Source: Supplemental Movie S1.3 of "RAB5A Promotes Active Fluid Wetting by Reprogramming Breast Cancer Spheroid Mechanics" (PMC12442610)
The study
The authors place spheroids (3D cell clusters) of MCF10.DCIS.com human breast carcinoma cells on matrix-coated surfaces. The cells carry either a doxycycline-inducible RAB5A construct (an endosomal GTPase) or an empty vector (EV, control). The authors test what raised RAB5A does to cell movement, adhesion and mechanics.

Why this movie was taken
It gives a 3D view of spheroids on fibronectin-coated glass, seen from below; a companion movie shows the side view. Left panel: EV control. Right panel: RAB5A-expressing. Magenta: nuclei. Cyan: actin. Each frame is a denoised 3D reconstruction of a z-stack, drawn inside a box with axis ticks every 100 µm (box about 330 µm wide). The cyan strip at the upper left edge of each panel lies outside the spheroid; the paper does not explain it. The printed clock runs from 0 to 420 min over 15 frames, so about 30 min apart if evenly spaced. How long after seeding 0 min falls is not stated.

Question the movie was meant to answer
How do the outline of the spheroid, the arrangement of its nuclei and its actin change over time on fibronectin, and do the two conditions differ?

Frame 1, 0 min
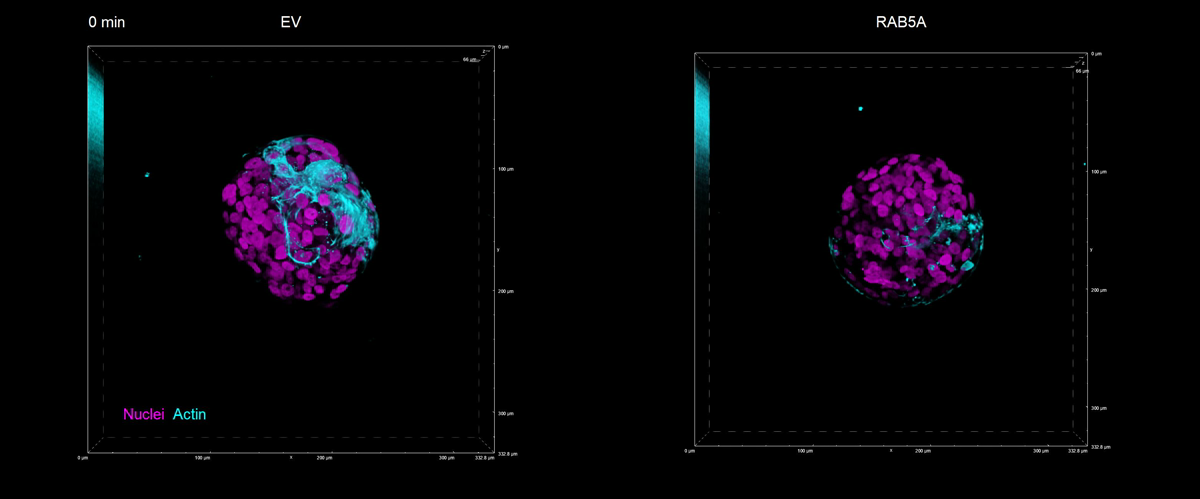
Each spheroid is a ball of carcinoma cells held together by cell-cell junctions and tensioned by cortical actomyosin. On fibronectin, such cells normally engage integrins, push out actin-rich protrusions and pull on the matrix. The spheroid then spreads if adhesion and traction outcompete its own cohesion and surface tension, much as a droplet wets a surface. RAB5A drives early endosome formation and so influences how integrins, junction proteins and growth-factor receptors are internalised and recycled. In jammed monolayers, including this cell line, raising it restarts collective motion [PMC11908352]. The experiment asks whether it also changes how a spheroid moves, adheres and deforms.

At the first time point both spheroids are compact and roughly round, about 130 µm across, with densely packed nuclei and no cells migrating out onto the surrounding fibronectin. Both have nevertheless begun to adhere: the companion side view shows each resting on a flat, actin-bearing foot, roughly 80 µm wide in the control and 60 µm with RAB5A, beneath overhanging sides. The outline seen here is therefore the equator rather than the contact.

In the control, some cells carry broad, fibrous actin sheets that rise from the foot over one flank, and a curved actin cable borders a group of nuclei, possibly a supracellular bundle or one cell's edge. The RAB5A spheroid shows only small actin patches and a thin, broken rim high on its sides. Most cells in both show little actin, probably because labelling is uneven, so this difference cannot yet be credited to RAB5A.

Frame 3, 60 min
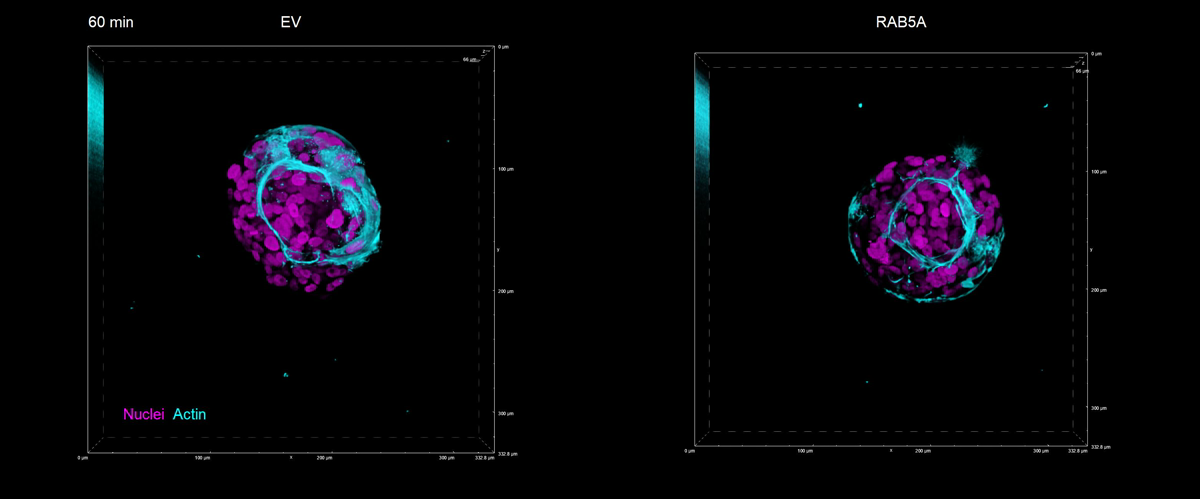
Both spheroids turn almost as rigid bodies while their contacts are young, RAB5A much more. Its nuclei keep their pattern while rotating about 18° by 30 min and 6° more by 60 min, as the whole mass shifts about 20 µm. The control turns only about 8° and then nearly stops. Uneven crawling by the cells touching the glass could supply the torque; the slowing fits adhesion becoming firmer.

Meanwhile both organise actin into a ring, about 70-90 µm across, that encloses many nuclei on the face seen from below, making a supracellular cable more likely than a single cell's edge. In the control, the upper arc thickens first; by 60 min it has joined the flank sheets into a nearly closed loop, while the left arc has moved outward by roughly 20 µm. In the RAB5A spheroid, short arcs appear by 30 min and become a wider, nearly continuous ring by 60 min.

Outward movement argues against a contracting purse-string. The companion side view shows an actin foot widening on the glass beneath overhanging sides, so the ring probably marks the rim of an enlarging adhesion, where tension aligns actomyosin.

At the RAB5A spheroid's upper edge, a fan of actin reaches beyond the nuclei, probably a lamellipodium. The equators have barely changed: only the contact is growing. The scarce RAB5A actin at 0 min therefore did not prevent cable assembly.

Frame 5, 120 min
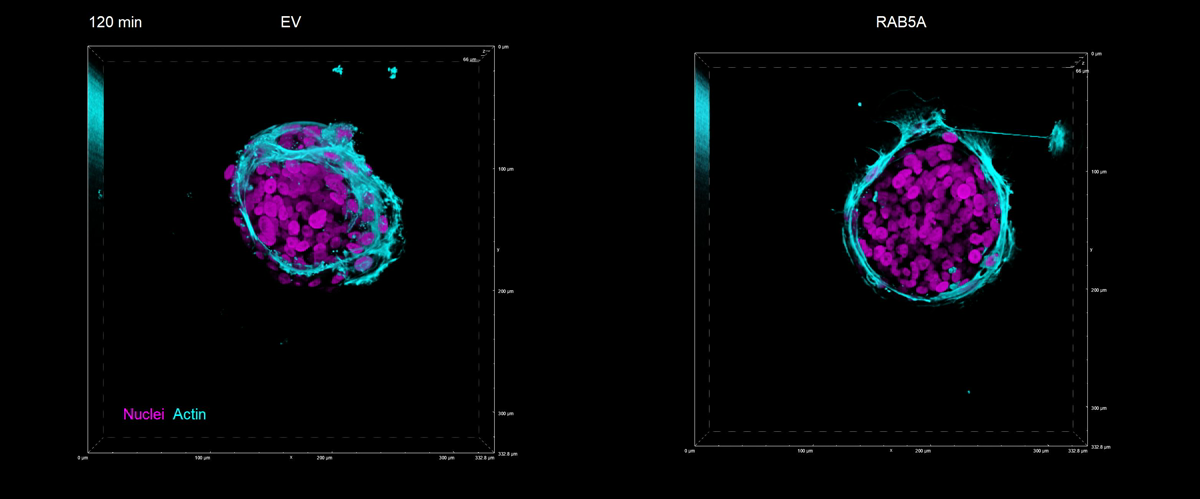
The RAB5A spheroid is flattening its underside onto fibronectin, and its adhesion front has caught up with its own equator; in the companion side view the once overhanging sides now stand nearly upright on a flat foot. Its actin ring widens steadily from about 70 to 100 to nearly 140 µm, roughly 0.5 µm/min per edge, and comes to enclose nuclei that lay outside it. This fits a ring marking the rim of an advancing contact. Radial actin spikes and a broad lamella at one pole of the ring now reach past it, so traction probably pulls the edge outward while the cable restrains it.

The earlier fan has moved out to about 90 µm, tethered by a thin actin process along the glass. It shows no nucleus, so it may be a far-reaching protrusion, a fragment or an unlabelled cell trailing a retraction fibre.

The control also spreads, but unevenly: its ring reaches about 100-115 µm and leaves nuclei outside, which the side view shows still overhanging the contact, while ragged protrusions push from one flank. Counting those protrusions, its outline averages about 140 µm, so the two actin footprints are still of similar extent. What separates them is that the RAB5A ring, slower to form, has widened on all sides and overtaken the control's. This suggests RAB5A speeds and evens out spreading, but from one spheroid each.

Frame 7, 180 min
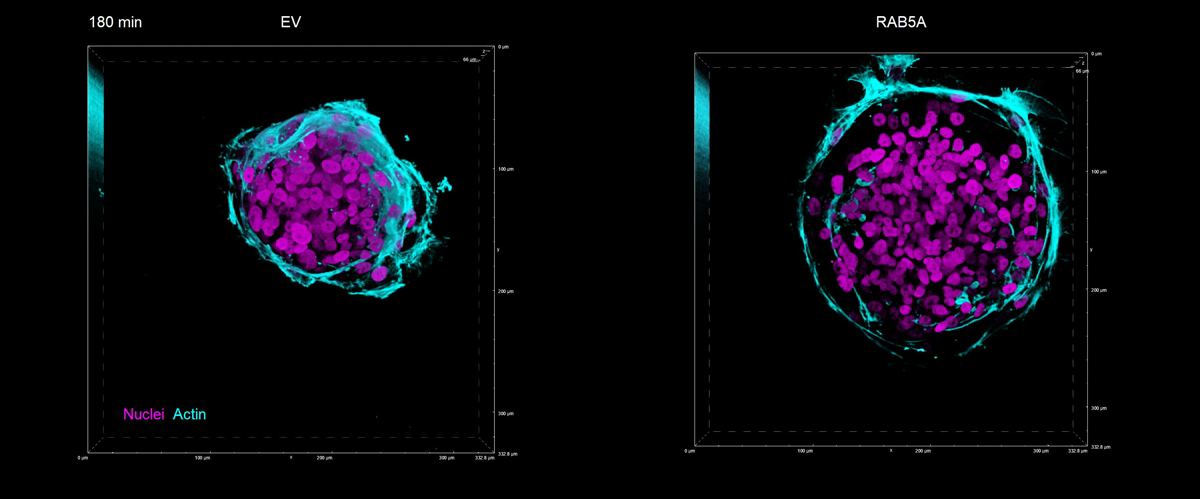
The RAB5A spheroid is now wetting the fibronectin rapidly. Its outer actin edge widens from about 135 to 180 to 220 µm, roughly 0.7 µm/min per side and slightly faster than before, so contact area has grown about 2.6-fold. Its nuclei spread apart across this larger footprint as cells above settle or intercalate: the companion side view shows the steep-sided mass becoming a tapering dome whose top, near 60 µm, has come into the imaged depth.

The single RAB5A outline has become two concentric actin systems with nuclei between them, and the inner arcs then fragment. Marginal cells may have crawled past an older cable, but the side view also shows actin patches high on the dome's flanks, so part of the inner system is probably cortex of the former spheroid surface, now lying inside the wider contact. At the leading side, lamellipodial fans anchor the edge and a taut cable spans between them; one fan's stalk contains a nucleus, suggesting a leader-like cell. The tethered fan has left the field.

The control gains ground too, but on one side. Its actin flank advances about 25-30 µm in the hour, near 0.45 µm/min, while the opposite side hardly moves. Its nuclei stay tightly packed in a tall, steep-sided core. Its ring now encloses most of them, a stage RAB5A reached about an hour earlier, consistent with slower adhesion or stronger cohesion.

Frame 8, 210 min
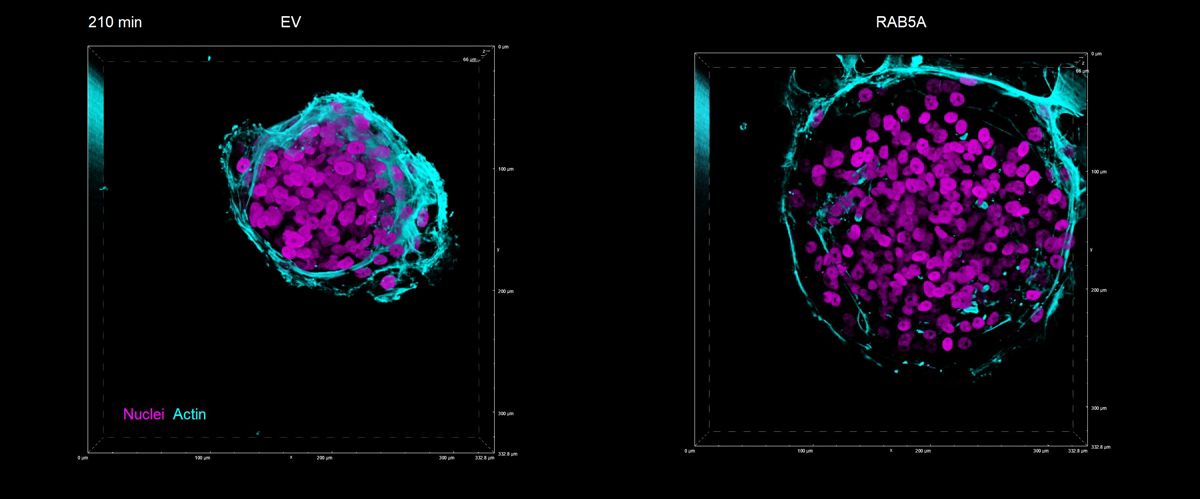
The RAB5A spheroid keeps spreading on fibronectin, its outer actin edge widening from about 220 to 250 µm. That is roughly 0.5 µm/min per side, perhaps slightly slower than before. The bulk follows the margin: nuclei separate and are easier to tell apart near the rim, and the companion side view shows the dome sinking to about 50 µm, with cells still layered in the centre.

At one corner the leader-like fan broadens and pulls the cable into a sharp apex, with flattened nuclei lying along it. This suggests traction transmitted into a tensioned supracellular bundle. The opposite margin advances about as far with only a thin, broken rim, so a thick cable is probably not required, though uneven labelling could hide one. The inner arcs break up further. Some may be an older ring disassembling, but the brightest patch lies high on the dome's flank in the side view, so it probably belongs to the upper surface.

The control advances on its active flank and upper edge by about 8-10 µm, near 0.3 µm/min, and hardly elsewhere. Its flank actin reorganises into looping protrusions and a few nuclei sit outside the ring, but its core stays tall and tightly packed. Its spreading is therefore polarised, with protrusion outrunning the movement of the bulk.

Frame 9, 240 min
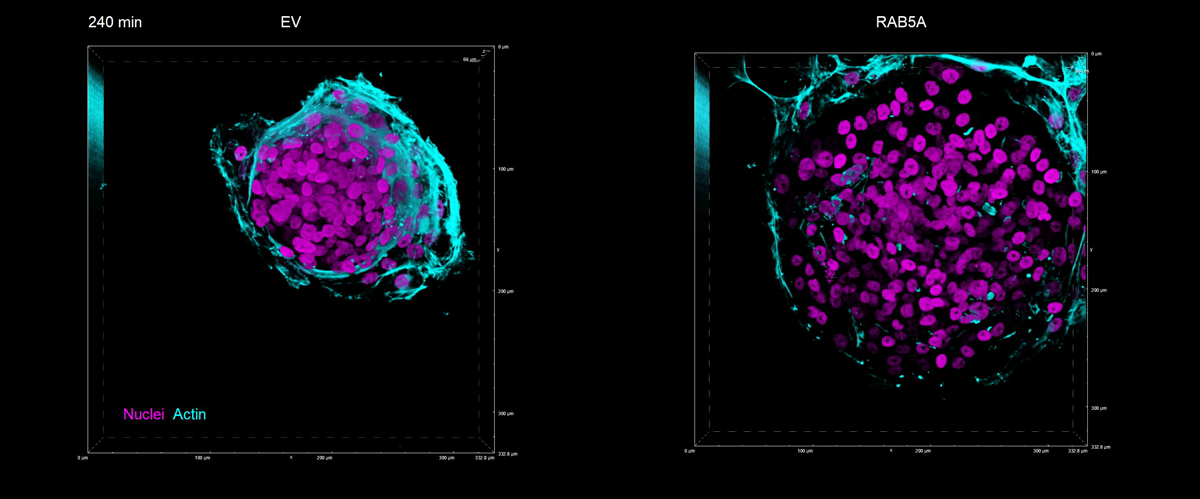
The RAB5A spheroid keeps wetting the fibronectin at about its recent pace: marked points on the upper cable and the corner apex advance roughly 12-18 µm, near 0.4-0.6 µm/min, while the companion side view shows its dome sinking to about 40 µm. The edge now leaves the imaged field, so total width can no longer be read. One flattened nucleus stays embedded in the upper cable as it moves outward, so the bundle is probably carried with marginal cells rather than dismantled and rebuilt ahead of them. At the corner, by contrast, the bundle splays into a mesh with nuclei lying within and beyond it, suggesting that leader cells loosen the cable as they crawl. A second branched fan extends at another corner. Behind the rim, nuclei thin out further while the centre stays overlapped.

The control keeps spreading on one side: its flank loops consolidate into nested, parallel actin bundles about 7-15 µm farther out, with some nuclei between these and the largely stationary inner ring. In the side view this margin is a thin skirt on the glass around a steep core, with actin climbing the core's wall. Part of the inner ring is therefore probably the foot of that wall. The control resembles RAB5A's earlier two-system stage in outline but not in shape, since its core remains tall and packed.

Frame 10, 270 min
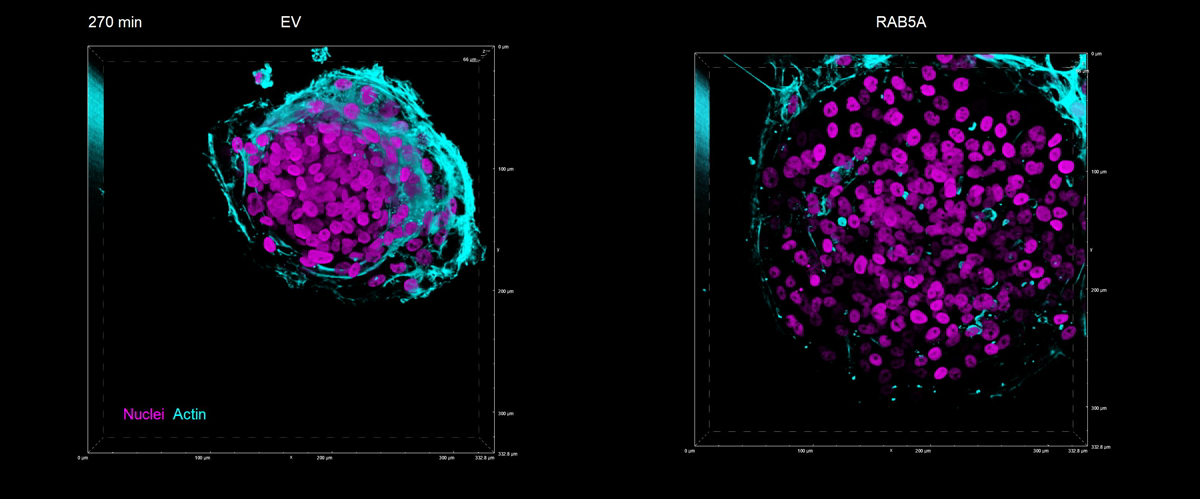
The control continues its one-sided spreading, and cells now visibly move along with its margin. Its upper and outer-flank edges advance roughly 8-12 µm, about 0.3-0.4 µm/min and close to its pace since about 150 min, and the nuclei between the two actin systems move out by a similar distance. Protrusion is therefore being converted into displacement of cell bodies, probably through traction on fibronectin. The inner ring barely moves along the lower side, but it splits into separate strands where one nucleus now sits among them. Within the core, the nuclei nearest the glass also fan apart by about 10%, yet the core still looks crowded, probably because the tall mass above supplies more cells to the base.

The RAB5A spheroid still wets the surface, with its visible side and lower margins advancing about 10-15 µm, near 0.4 µm/min, its nuclei separating by about 12% and its dome down to about 35 µm in the companion side view. The edge speeds and local stretch are now similar in the two, so the remaining difference lies mainly in accumulated area and in how far the bulk has flattened.

Two actin-rich clumps appear beyond the control, one containing nuclear signal. They may be detached or drifting cells, since no separation was seen.

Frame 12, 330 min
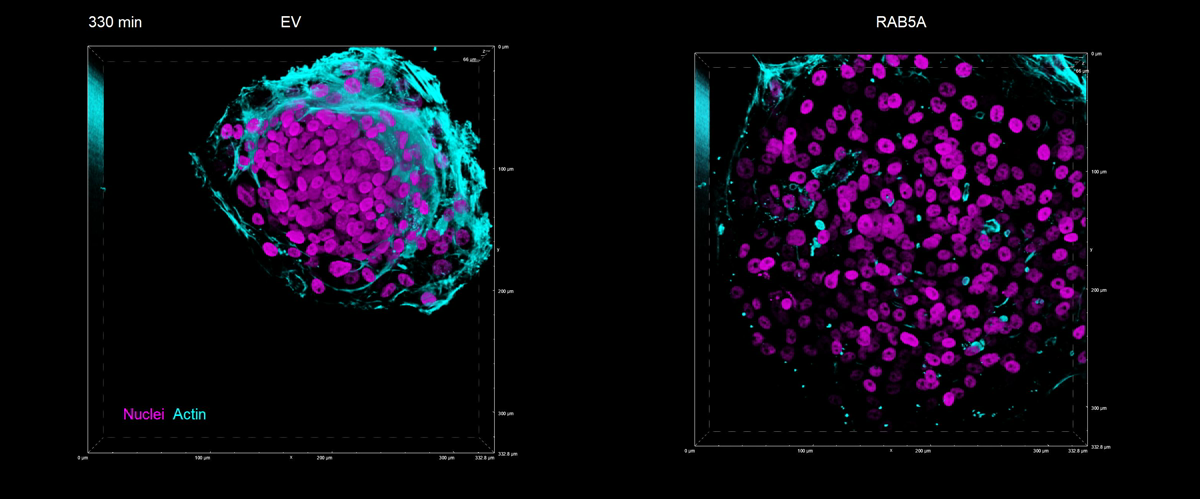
The control continues to spread by sending cells beyond its inner actin band and onto the fibronectin. More nuclei now lie between the band and the margin, and its lower strands thin and separate, but its upper arc gathers into a smooth, thick band. In the companion side view this is a broad actin sheet standing on the core's steep wall, well above the glass. It is therefore probably cortex wrapping the core under tension rather than a cable left on the substrate. The core stays tall and tightly packed. The smooth outer-flank cable gives way to short oblique bundles and ragged protrusions, suggesting a switch from cable to crawling edge. At one corner, a protrusion draws the margin into a nearly straight, taut edge.

The RAB5A spheroid keeps wetting the surface, its side and lower margins moving about 22-26 µm (near 0.4 µm/min), and the nuclei follow almost as far. Control edges still in view gain about 10-20 µm (0.15-0.35 µm/min). The gap between nuclei grows by about 20-24% in the RAB5A spheroid against 15% at the base of the control, so RAB5A's bulk again deforms faster. Its dome has sunk to about 30 µm, although some nuclei still overlap centrally.

The clumps beyond the control shift and then largely disappear, supporting loosely held or drifting cells.

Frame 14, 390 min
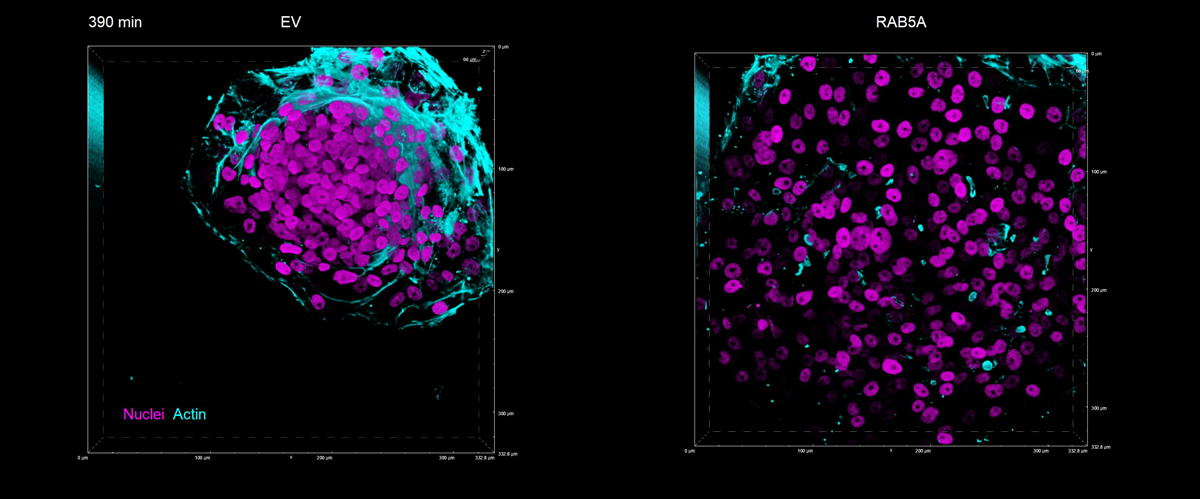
The RAB5A spheroid keeps wetting the fibronectin through cells still spreading apart behind its margin. A rim nucleus on its lower side moves out about 33 µm (near 0.55 µm/min), while a conspicuous cluster of nuclei at the centre shifts only about 10-14 µm. This gradient fits outward expansion, superimposed on a small drift of the whole mass. Gaps between nuclei widen, and the companion side view shows a low, nearly even layer about 25 µm thick, though some nuclei still overlap centrally. An actin loop inside the mass thins to a single strand. It looks like the border of one brightly labelled cell near the upper surface, so it need not be a remnant of the early ring. Most of the side cable leaves the field.

The control advances more slowly, its lower edge gaining about 10-13 µm (0.2 µm/min). The taut, nearly straight edge now bows outward, so traction along it probably overcomes the cable's restraint. The upper inner band, which sheathes the core's wall, also shifts out about 10 µm, with nuclei beyond it moving similarly or farther, while the core's lower side stays put. That band is therefore displaced by spreading, not a fixed boundary. More nuclei lie within and beyond the thinning flank of the ring, suggesting cells leaving the core, which nevertheless remains tall and tightly layered.

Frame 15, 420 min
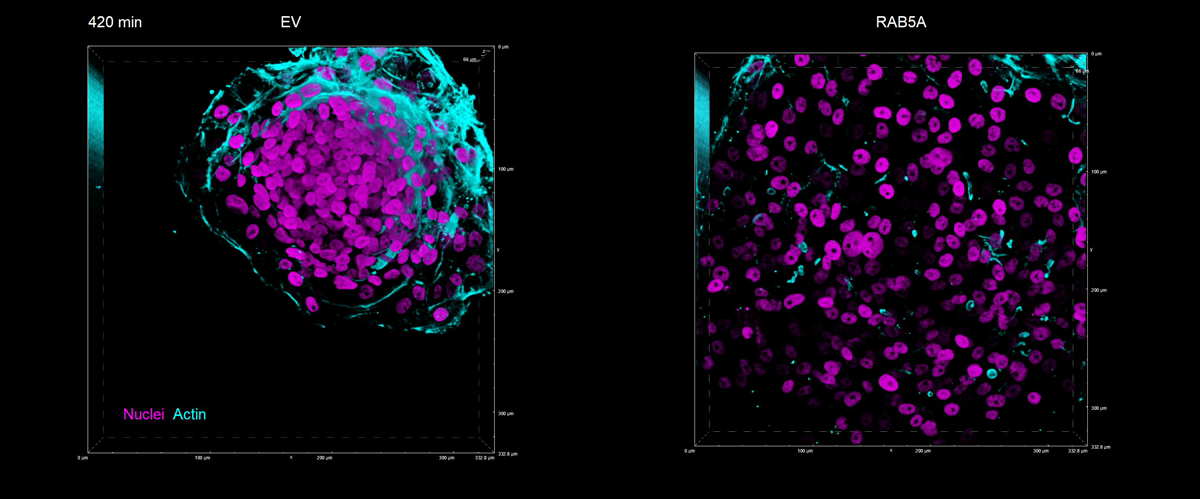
The RAB5A spheroid is still stretching over fibronectin as a connected mass. Nuclei toward the upper margin move up about 5-12 µm and those lower down descend about 8-15 µm, a stretch near 10%. The two sides separate by only about 5%, one side moving and the other nearly still. A conspicuous clump and a pair of oversized nuclei, possibly one binucleate cell, stay grouped, and most neighbours keep their order. Much of the expansion therefore looks like stretching with little rearrangement; the companion nuclear-tracking movie likewise shows nearly straight radial paths with RAB5A. The side view shows why spacing grows: the mass is now a layer only about 20-25 µm thick.

The control advances only about 5-9 µm where its edge is visible. Its upper inner band frays into strands with nuclei among them, and its core loosens further at the periphery. In the side view the core still stands at least 60 µm high above a thin skirt.

By 420 min, RAB5A has largely wetted the surface while the control keeps a cohesive core. Faster adhesion, stronger traction or weaker cohesion could each explain this. Companion traction maps on soft PDMS argue against a simply stronger pull: rim stresses are similar early, and RAB5A's mean stress falls well below the control's as it spreads. In the same cell line, another perturbation speeds wetting by lowering tissue viscosity [PMC11908352], so easier bulk deformation is plausible.

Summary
Each spheroid behaves like a cohesive, tensioned droplet: adhesion and traction on fibronectin pull it flat, while cell-cell junctions and cortical actomyosin resist. At 0 min both are compact, about 130 µm across, and the companion side view shows each already resting on a small actin-bearing foot. In the first hour the RAB5A spheroid turns about 24° almost as a rigid body, the control about 8°. By 60 min each has an actin ring on its underside, marking the rim of an enlarging contact.

The RAB5A ring widens to nearly 140 µm by 120 min, enclosing most nuclei. Lamellipodial fans then form, and the outer actin edge reaches about 250 µm by 210 min. It leaves the field from 240 min. Nuclei keep separating as the side view shows the dome sinking from about 60 µm at 180 min to a layer of 20-25 µm at 420 min.

The control protrudes early and spreads steadily but towards one flank. Nested actin bundles form by 240 min and nuclei move out between them from about 270 min. At 420 min it has a broad, thin margin around a packed core at least 60 µm high, wrapped by actin on its wall.

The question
Answered for this pair. From similar starts at 0 min, the RAB5A outline exceeds the field by 240 min and flattens throughout, whereas the control becomes a lopsided skirt around a standing core. The actin footprints are still of similar extent at 120 min; the divergence follows. The 330 and 420 min frames show the nuclear contrast best: dispersed with RAB5A, crowded in the control. Actin goes from ring to outward-moving, thinning rim with RAB5A (120 and 240 min), but persists as thick bundles and a wall around the control core.

There is one spheroid per condition here and actin labelling is uneven, but companion bright-field and nuclear-tracking movies on fibronectin show the same contrast. This movie cannot separate adhesion, traction and cohesion. Companion traction maps on soft PDMS show no stronger stress with RAB5A, which favours easier bulk deformation or faster adhesion. Late RAB5A edges are out of view.

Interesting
1. The control is probably not merely delayed. At 420 min its actin outline is about 240 µm, near RAB5A's at 210 min, yet its core is still at least 60 µm high where RAB5A's dome was then about 50 µm and falling. Its basal nuclei also fan apart, by roughly 10% per 30 min around 270 min, so margin advance and basal stretching occur without the bulk draining. RAB5A may make the interior more fluid. Moderate confidence. Test: compare height, nuclear spacing and neighbour exchange at matched footprint in many spheroids.

2. The control spreads mainly toward the flank that carried actin sheets at 0 min, advancing some 90 µm there while the opposite side hardly moves. Early contact or pre-existing polarity could set direction, though brightly labelled cells could bias this. Low to moderate confidence. Test: uniformly labelled spheroids with traction-force and adhesion imaging from seeding.

3. The RAB5A spheroid rotates coherently before it spreads, and slows as its ring forms. RAB5A may promote coordinated crawling that first spins a weakly held spheroid and, once adhesion firms up, drives it outward. Low confidence, from one spheroid, and unequal contact at the start could also explain it. Test: measure rotation and contact area from seeding in many spheroids, with integrin function lowered.

